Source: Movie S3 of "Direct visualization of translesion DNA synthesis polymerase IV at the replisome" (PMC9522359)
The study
The authors assemble replisomes from purified E. coli proteins on single DNA molecules in a flow cell, with no cells present, and use TIRF microscopy to test how the translesion polymerase Pol IV relates to DNA replication on undamaged templates.

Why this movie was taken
It shows Pol IV and DNA together. Circular templates are fixed to the glass by a tail, and flow stretches any newly made double-stranded DNA. Green is DNA stained with SYTOX Orange, in which the circular template appears as a bright spot; red is Pol IV labelled with the dye Cy5. Cy5-Pol IV (200 nM in the experiments described) was present only while replisomes assembled; unbound protein was then washed out before a start solution without Pol IV launched synthesis. One panel, two colour channels overlaid. A counter runs from 0 to 230; its unit is not printed (seconds or frame number). Scale bar 5 µm, equal to 17.5 kb of double-stranded DNA.

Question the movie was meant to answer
Where is the Cy5-Pol IV signal relative to the DNA molecules, and how does it behave over time?

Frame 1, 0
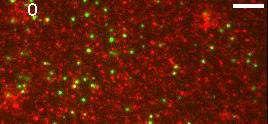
The system is a bacterial DNA replication machine rebuilt on single circles of DNA. In the standard E. coli replisome, DnaB helicase unwinds the parental duplex and Pol III copies both strands, held on the DNA by β sliding clamps, while primase starts each lagging-strand fragment. On a circle this becomes rolling-circle synthesis: the displaced strand is made double-stranded and feeds a growing tail, so flow should carry the circle downstream at the tail's free end. Pol IV, a slower, error-prone translesion polymerase, also binds β. The experiment asks whether Pol IV loaded during assembly stays with the replisome on undamaged DNA, or is lost once Pol III runs.

At clock 0 most SYTOX Orange-stained templates are compact spots, so little long duplex is stretched out. A few short streaks may be early products or DNA that was already extended. Just over a quarter of the templates carry clear Cy5-Pol IV, while others show little above background. Only about 4% would do so if Cy5 were placed at random, and the brightest DNA spots show that stain bleed-through is too weak to explain it, so much of this Pol IV is probably on the DNA. Many Cy5 spots and a few diffuse clusters lie away from any visible DNA, probably protein stuck to the glass after the wash. Binding to a template is not yet binding to a replisome; the stronger test is whether Pol IV travels with a circle as its tail lengthens.

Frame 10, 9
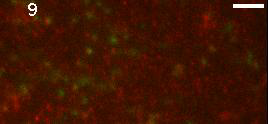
Flow has probably just pulled out duplex DNA that already existed, more than replisomes have made new DNA. Several templates that were compact or short at clock 2 are drawn out along the flow by clock 3 to 4, each by about 2 to 2.5 µm (some 7 to 9 kb) and the longest to about 4 to 5 µm in all, and then keep roughly that length to clock 8. Processive synthesis should lengthen tails steadily, whereas a single jump and plateau shared by several molecules fits stretching as flow rises, perhaps when the start solution arrives. A brief burst of synthesis is not excluded, as the counter's unit is unknown. My earlier reading of compact spots as little stretched duplex therefore says little about how much duplex exists: slack tails can look compact.

Some stretched tails carry Cy5 signal along their length, so Pol IV may bind the duplex as well as the circle, though SYTOX Orange bleed-through could mimic this. Most templates remain compact. At clock 9 focus is lost, so the dimming of both signals is no evidence that Pol IV has left.

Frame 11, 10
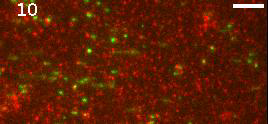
The DNA and Pol IV populations appear essentially unchanged: with focus back, compact templates and Cy5 clusters reappear where they were, so clock 9 showed no real loss of either. Cy5-Pol IV still overlaps a subset of compact templates, while other templates carry little and many Cy5 spots have no DNA beneath them. With no free Pol IV in the start solution, the signal that remains is probably protein retained from assembly, on DNA or stuck to the glass.

The longest tail still spans roughly 4 to 5 µm (about 15 to 17 kb), close to its earlier length, which favours flow-stretched duplex over continuing synthesis. Its brighter downstream part is probably not the circle: a compact template already sat there at clock 0, before the tail was drawn out to it. The tail's own end, where a replisome would sit, is therefore hidden or faint. Fainter mixed signal runs along the tail, so Pol IV on the duplex and dye bleed-through both remain possible. Whether Pol IV moves with a replisome is still untested, because no circle has clearly advanced.

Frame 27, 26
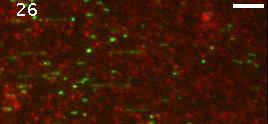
Some replisomes now appear to be copying DNA. The tail just downstream of the crowded group of templates lengthens progressively, its far end advancing about 2 to 2.5 µm (7 to 9 kb) from clock 10 to 26, and the lowest tail gains about 1.1 µm (4 kb). If the counter is in seconds, the first is roughly 500 bp/s, plausible for Pol III and far faster than Pol IV, which with the β clamp alone extends only about 5 nt/s [PMC5643309]. This weakens my view that the tails were only flow-stretched duplex, although the longest tail at clock 10 changes little and probably has a slow, stalled or absent replisome.

The tail near the clock gives a first hint of Pol IV travelling. From about clock 15 it ends in a Cy5 spot, which moves some 0.8 µm downstream by 26 as duplex lengthens behind it. The gain is small, and part of it spans a focus loss. The faster tail below the crowded templates shows no distinct Cy5 at its circle, so detectable Pol IV is not needed for growth there.

Cy5 falls between clock 15 and 23, both on several templates and off DNA, while SYTOX Orange recovers after another focus loss. Pol IV may be dissociating without replacement, but loss away from DNA also fits Cy5 bleaching or residual focus error.

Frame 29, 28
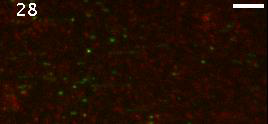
Neither the replisomes nor the Pol IV population shows a resolvable change over this short interval. Templates and tails look much the same at clock 27 as at 26; then SYTOX Orange, Cy5 and the background all drop together by clock 28. Loss of Pol IV would not dim the DNA stain, and breakage of tails would not dim Cy5 stuck to the glass, so the common cause is probably weaker excitation or another focus shift. The compact templates stay in place and fairly sharp, and the largest Cy5 clusters off DNA persist, so clock 28 is no evidence that Pol IV has dissociated.

The tail that had been lengthening remains faintly visible, with its downstream end close to where it was. At its earlier average pace it would gain only about 0.3 µm (1 kb), near the resolution limit, so continued synthesis and a pause are both possible. Pol IV co-travel remains untested.

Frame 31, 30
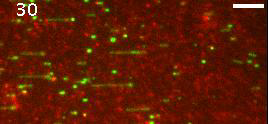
The replisomes and Pol IV have probably changed little; signal has returned around them. SYTOX Orange, Cy5 and the DNA-free background rise together from clock 28 to 30, while compact templates keep their places. This confirms that the earlier dimming was not loss of DNA or protein. With no Pol IV in the start solution, the Cy5 rise is not recruitment either.

Several molecules now show clear duplex tails of about 4 to 6 µm (14 to 22 kb), but they were faintly present at clock 28 or 29, so they were revealed rather than made now. The tail below the crowded templates spans about 6 µm, and its downstream end, a bright SYTOX Orange spot that is probably the circle, has moved no more than the resolution allows.

That circle carries no distinct Cy5 spot. Tails look more mixed than many compact templates, but the Cy5 background under thin DNA could produce this, so Pol IV along duplex remains unproven.

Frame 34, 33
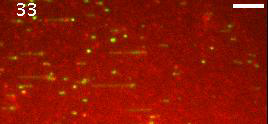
At least one replisome is probably still synthesizing. The circle at the end of the tail below the crowded templates moves roughly 0.3 to 0.4 µm (about 1 to 1.4 kb) downstream, close to this tail's earlier average pace. The step is near the resolution limit, but the other long tails keep their downstream ends, or nearly so, which argues against drift of the whole field and favours a pause, slow synthesis or no active replisome on those molecules.

Pol IV shows no clear new binding. Cy5 background rises as a smooth haze over DNA-free glass while SYTOX Orange weakens, so templates look more mixed without gaining distinct Cy5 spots. A change in excitation, focus or scaling is likely; residual Cy5-Pol IV in solution is possible but unproven.

The tail near the clock still ends in a discrete Cy5 spot, which stands out above the haze. The bright SYTOX Orange spot about 1 µm further downstream has been there since clock 0 and is probably a separate template, not this tail's circle. Pol IV therefore sits at the tail's end, as expected for protein at or near a replisome, although the end has moved too little since clock 30 to test co-travel again.

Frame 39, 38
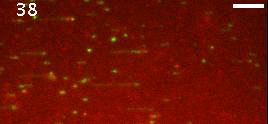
Pol III replisome synthesis probably continues on the tail below the crowded templates. Its circle moves downstream in small increments, about 0.5 to 0.6 µm (roughly 2 kb) after allowing for a slight shift of the whole field, close to its earlier average pace. This supports the tentative step read at clock 33. The longest neighbouring tail keeps its downstream end, so flow alone is unlikely to explain the advance.

The advancing circle still shows no distinct Cy5 spot even as the Cy5 haze fades, so this replisome seems to copy DNA without detectable Pol IV. Unlabelled or bleached Pol IV would be invisible, and this is only one molecule.

On the tail near the clock, Pol IV persists at the tail's end, about 1 µm short of the stationary template that lies downstream. The spot creeps at most 0.2 µm in this interval, so the tail has slowed or paused with its Pol IV in place. That template also carries Cy5 and looks richer in it as SYTOX Orange dims, but other templates shift balance both ways, so this is not evidence of recruitment. The falling haze could reflect washout of residual protein or changing illumination.

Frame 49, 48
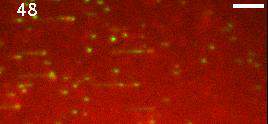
Replisome activity seems to shift between molecules. The circle below the crowded templates, which had been advancing, now holds its position within the field's wobble, so that replisome has probably paused, stalled or lost its polymerase. A compact spot appears on its tail by clock 46, about 2.4 µm (8 to 9 kb) upstream of the circle, and persists at 48. It brightens in SYTOX Orange and Cy5 together, with little more Cy5 relative to DNA than a stationary template, so it is more likely duplex that has coiled or caught on the glass than a new Pol IV cluster. Such a trap could itself hold the circle back.

The long tail above, earlier treated as static, now extends. Its Cy5-rich downstream end moves roughly 0.7 to 1 µm (2 to 3.5 kb), mostly after clock 43, while the bright SYTOX Orange segment, where a compact template lay from the start, stays put. With the tail near the clock this makes two candidates for Pol IV travelling with a growing end, but Cy5 background rises too and the end is blurred, so flow-released slack remains possible. The focus loss at clock 45 reverses and indicates no dissociation.

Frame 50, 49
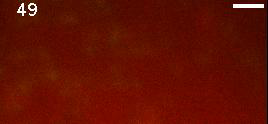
The replisomes and Pol IV cannot be assessed at this moment, and nothing suggests that either has left the DNA. Compact templates, stretched tails and discrete Cy5 spots all blur away together within one count. Pol IV dissociation would spare the SYTOX Orange signal, and tail breakage would spare the compact templates. Broad smudges remain where the brightest templates sat, including the large one at the end of a tail near the left edge, so the DNA is probably still tethered and another focus loss is the likely cause.

The diffuse Cy5-channel background dims but outlasts the spots, still strongest toward the lower part of the field. It is therefore probably not mainly Pol IV bound to individual DNA molecules; residual protein in solution or uneven illumination would fit better. This haze weakens any case for Pol IV on DNA based on mixed colour alone. Whether the candidate Cy5-rich end keeps advancing with its tail must wait until focus returns.

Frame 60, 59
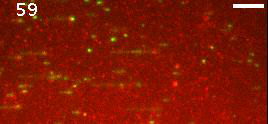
At least one paused replisome probably resumes synthesis. With focus back, the circle below the crowded templates holds its place from clock 51 to 54, then moves about 0.3 to 0.4 µm (1 to 1.4 kb) downstream by 59. The compact spot on its tail barely moves, as expected for trapped duplex. A template just upstream of this circle's position, compact at clock 51, draws into a short streak displaced downstream, perhaps starting synthesis or released slack. The lowest tail gains about 0.6 µm, and among the crowded templates an end begins to move off a cluster it had overlapped.

The long tail above creeps a further 0.3 to 0.5 µm and ends in a clearer Cy5 spot, which keeps its place at the tip. This strengthens the case for retained Pol IV at a growing end, though the step is small. On the tail near the clock the Cy5-marked end has reached the stationary template, so the two can no longer be separated.

A compact template below the crowded group vanishes after clock 54 while its neighbours remain, probably through detachment or breakage. A bright Cy5 cluster lands on DNA-free glass between clock 49 and 52 and stays, so some labelled material still arrives with the flow although the start solution contains no Pol IV.

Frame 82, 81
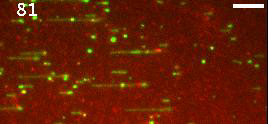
Several replisomes are now synthesizing at once, with Pol III the likely polymerase. A circle among the leftmost tails advances steadily by about 2.5 to 3 µm (9 to 10 kb). The lowest tail grows about 1.5 to 2 µm. The circle below the crowded templates gains about 1 µm by clock 70, then pauses. Fixed neighbouring templates exclude drift. The leftmost and lowest ends keep no persistent Cy5 spot, whereas Cy5 sits about 1 µm behind the paused circle, perhaps on finished duplex.

Pol IV remains at the end of the long tail above: its Cy5 spot moves about 0.6 to 0.7 µm downstream and then holds, supporting co-travel on that molecule.

Near the clock, duplex suddenly extends about 3 µm past the stationary template around clock 62 to 64, too fast for Pol III if counts are seconds, so duplex caught at that template was probably released. The new end then gains about 1.5 µm more gradually and carries Cy5 close to its tip by 78, as expected if the Pol IV that reached the template stayed with the DNA.

The off-DNA Cy5 cluster that landed at clock 50 shifts downstream at 70 and is gone by 74, so it detached and did not simply bleach. The Cy5 haze also falls, so clearer DNA partly reflects contrast.

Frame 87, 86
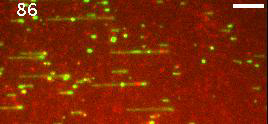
At least one replisome is still synthesizing, most plausibly with Pol III. The leftmost advancing circle moves about 0.9 to 1 µm (3 to 3.5 kb) further in successive steps while the mixed Cy5 and SYTOX Orange spot beside it stays put. At 600 to 700 bp per count this continues its earlier progress, still with no distinct Cy5-Pol IV spot.

Two other extensions look less like synthesis. The long tail above the paused circle gains about 1 µm in a single count, then its end only fluctuates; its compact Cy5 spot becomes a weak smear, suggesting released slack with Pol IV dispersing, dissociating or bleaching. This weakens my case for co-travel there. The tail near the clock lengthens about 1.5 µm, mostly between 83 and 84, so release from the glass is again likely, although synthesis may contribute.

Below, Cy5 remains about 1 µm behind the paused circle, consistent with Pol IV held on finished duplex or stuck to the glass, not at the replisome.

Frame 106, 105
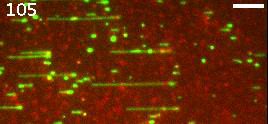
Flow probably releases trapped duplex on one molecule while replisomes elsewhere keep synthesizing. The paused circle below the crowded templates moves about 4.6 µm (16 kb) downstream: about 1.2 µm by clock 95, then 2.3 µm (8 kb) in a single count at 96, then a slower 1 µm by 105. That step is far too fast for Pol III if counts are seconds, and the bright SYTOX Orange spot mid-tail vanishes with it, as expected if coiled or stuck duplex unravels. The gradual advance before and after fits synthesis. Cy5 stays about 1 µm behind the circle through the jump and is weaker but still present at 105. That Pol IV was therefore on DNA, not stuck to the glass as I allowed, but riding released duplex does not show binding to a replisome.

Slower growth fits synthesis better elsewhere: the leftmost circle gains about 1.2 µm and the lowest tail about 0.9 µm. The tail passing the crowded templates, overlapping a fixed spot until now, emerges from it and gains about 0.8 µm, with Cy5 just behind its bright end. The tail near the clock also gains about 1 µm and ends in a Cy5-rich spot.

A short duplex below the long tail loses over half its length between clock 99 and 102, probably by breakage or recoiling.

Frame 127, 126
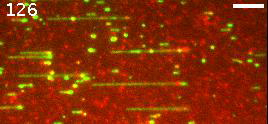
Several replisomes keep synthesizing, probably through Pol III, and Pol IV now appears to travel with at least two of them. The circle below the crowded templates advances steadily by about 1.6 µm (5.5 kb, some 270 bp per count), and a distinct Cy5 spot follows it about 1 µm behind. Pol IV fixed on finished duplex should fall behind as new DNA is added at the circle, yet the gap narrows slightly, so my finished-duplex reading now looks less likely. Stationary templates show the two channels aligned, so the gap is real. The tail passing the crowded templates gains about 2 µm (7 kb, some 330 bp per count) in small steps, and its Cy5 spot keeps pace just behind its bright end. Continued slack release upstream remains possible for either.

The long tail above gains almost 3 µm (10 kb), mostly by clock 119, and carries its Cy5-rich end downstream while its SYTOX Orange spots stay put. The tail near the clock and the lowest tail gain about 1.2 to 1.6 µm, both with Cy5 near the tip, while the leftmost circle nearly stops.

The Cy5 rise at clock 126 also covers DNA-free glass, so it does not show recruitment.

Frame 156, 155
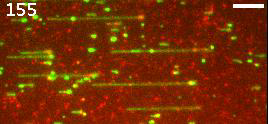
Replisomes probably keep synthesizing on several templates, with Pol IV at or near most growing ends. The tail near the clock lengthens about 2.4 µm (8.5 kb, some 290 bp per count) in small steps while its upstream bright spot stays put, and a Cy5-rich spot rides its advancing end throughout. The lowest tail gains almost as much, mostly by clock 136, also with Cy5 at its tip. The tail passing the crowded templates gains about 1.5 µm (some 190 bp per count), its Cy5 moving with it.

The circle below the crowded templates holds until about clock 140, then gains about 1.6 µm by 152 in steps. Its Cy5 spot stays bright and closes on the circle, from about 0.8 µm behind to overlap by 152 to 155. The gap was therefore not fixed, and this Pol IV cannot be sitting still on finished duplex; it may have moved to the fork, or the intervening DNA may have shortened. The long tail above extends about 2.2 µm between 131 and 136, over half of it within one count, too fast for Pol III if counts are seconds, so slack release is likely. Its Cy5 jumps with the end, then lags and broadens.

The tail at the left edge disappears by 136, probably through breakage or detachment.

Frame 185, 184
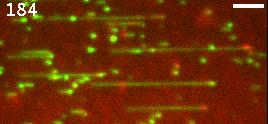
Replisome synthesis is probably mixed with flow releasing slack duplex, while Pol IV stays with several growing ends. On the long tail above the crowded templates' circle, a Cy5-rich end passes a stationary template and gains about 1.2 µm (300 bp per count) from clock 160 to 174, plausible synthesis. It then gains about 3.7 µm by 184, mostly within a few counts and too fast for Pol III if counts are seconds, yet Cy5 stays at the tip. The lowest tail gains about 1.2 µm (some 140 bp per count), its tip distinctly Cy5-rich, and the tail passing the crowded templates about 1.3 µm with Cy5 just behind its end. These tip signals persist through defocus that erases most off-DNA Cy5 speckle. This suggests retained Pol IV, though not necessarily within the replisome.

The tail near the clock barely grows until 174 with a strong Cy5 spot at its tip, then jumps almost 3 µm by 179 and its Cy5 smears toward the new end. A shorter neighbour jumps at nearly the same time, suggesting a flow disturbance. The crowded templates' circle gains about 3.2 µm, mostly in two jumps between 161 and 166 as SYTOX Orange brightens briefly upstream and then clears, consistent with uncoiling. Cy5 rides on that circle through the jumps and then weakens.

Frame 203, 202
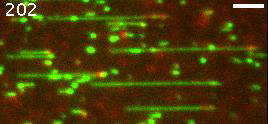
Replisome synthesis probably continues slowly on two molecules, both with Pol IV at or near the end. The lowest tail gains about 0.9 to 1 µm (3 to 3.5 kb, some 180 bp per count) without a large jump, and Cy5 stays in its end segment. By 202 that signal is longer and weaker, so Pol IV may be spread over the last micrometre of duplex and not held only at the circle. The tail passing the crowded templates gains about 0.5 µm, and its Cy5 spot, still about 1 µm behind the bright end, moves with it and stands out more clearly as haze and focus change. The crowded templates' circle moves no more than about 0.3 µm, so that replisome has probably paused or finished; its Cy5 is weak.

On the long tail above, the Cy5-rich tip wavers, then settles about 1.1 to 1.2 µm downstream and dims, through bleaching or dissociation.

The Cy5 haze falls while the discrete tip spots persist, so these are not merely background. With no Pol IV in the start solution, they most likely mark protein retained since assembly.

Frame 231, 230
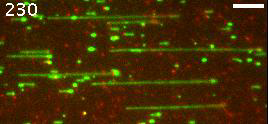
The lowest tail gives the cleanest late case of Pol IV travelling with a growing end. It gains about 1.8 µm (6 kb, some 220 bp per count), and Cy5 stays at its tip, weakening with defocus and returning at 225. Synthesis, probably by Pol III, fits this pace.

On the tail passing the crowded templates, end and Cy5 spot move together, but mostly in one step: between clock 205 and 210 the bright end shifts about 1 µm and the Cy5 about 1.4 µm downstream, as a SYTOX Orange spot mid-tail disappears. At 2 kb or more per count this is probably released slack carrying DNA-bound Pol IV. The end then overlaps a fixed template, with Cy5 just behind it and little further growth. The circle beyond the crowded templates holds position with almost no Cy5, probably paused. The tail near the clock wavers, then extends after 225, more like released slack.

A Cy5 cluster beside a compact template fades to near background by 211 while the DNA remains, through bleaching or dissociation. Retention of some Pol IV at growing ends is therefore likely, but these images cannot distinguish replisome binding from nearby duplex binding.

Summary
A reconstituted E. coli replisome copies a circle continuously: DnaB unwinds, Pol III synthesizes both strands, β clamps hold polymerases on the DNA, and the product feeds a flow-stretched duplex tail. At clock 0 most templates were compact. By clock 30 several had tails of about 4 to 6 µm, partly pre-existing duplex pulled out by flow at clock 2–4. Growth then continued on a minority, with pauses and jumps. The lowest tail reached about 10 µm (35 kb) at 126 and 16 µm (56 kb) at 230. The tail below the crowded templates reached about 20 µm (70 kb). Such sustained gains make real synthesis, probably by Pol III, much the best explanation overall, although flow-released slack caused jumps near 62–64, 96, 132, 161–166, 176–181 and 206–208. Many templates never extended, and a few vanished, as also happens in the companion movie without Pol IV. Off-DNA Cy5 spots thinned, and came and went with focus and haze, while Cy5 persisted at most long growing ends. The brief losses, such as clock 49, were defocus.

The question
Largely answered for location. At clock 0 just over a quarter of templates carry clear Cy5, against about 4% expected by chance. Cy5-Pol IV then lies at or within about 1 µm of the downstream end of five lengthening tails and moves with those ends for tens of counts: the tail near the clock (15–36 and 126–176), the long tail (from about 45), the tail passing the crowded templates (from about 96), the circle below them (82–165) and the lowest tail (from about 115). The signal far exceeds stain bleed-through, and the two channels are aligned on fixed templates. With no Pol IV in the start solution, this favours protein retained from assembly on undamaged DNA. Some advances lack distinct Cy5 (33–38 on one circle, most of the leftmost circle's run), and tip signals dim or smear. Residual protein and binding to duplex beside the replisome remain possible; the movie does not show Pol IV synthesizing.

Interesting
1. Growth with Pol IV present may be slower. From 30 to 230, the lowest tail averages about 210 bp per count and the tail below the crowded templates about 230, jumps included. In the companion movie without Pol IV, most tails I traced grow at roughly 400 to 600 bp/s; in the one with unlabelled Pol IV, three grow at roughly 220 to 400. Low confidence: few molecules, and this movie's counter simply matches frame number, so its unit is uncertain. Test: compare rates across many molecules, with catalytically dead Pol IV and without Pol IV.

2. Pol IV's distance from the circle changes on one molecule: about 1.1 µm (4 kb) behind at 84–110, 0.8 µm at 126–134, and overlapping the circle by 152. A channel offset or protein left on finished duplex cannot explain this. Pol IV might pass between lagging-strand clamps and the fork. Good confidence in the pattern, low in its cause. Test: labelled β and DnaB, and Pol IV lacking its clamp-binding motif.

3. Cy5 moves with the DNA through sudden jumps, for example at 96 and 179–181, so that Pol IV is held by DNA and not by the glass. Moderate confidence. Test: repeat with a higher-salt wash or excess unlabelled Pol IV after assembly, to see whether the retained protein can be removed or exchanged.

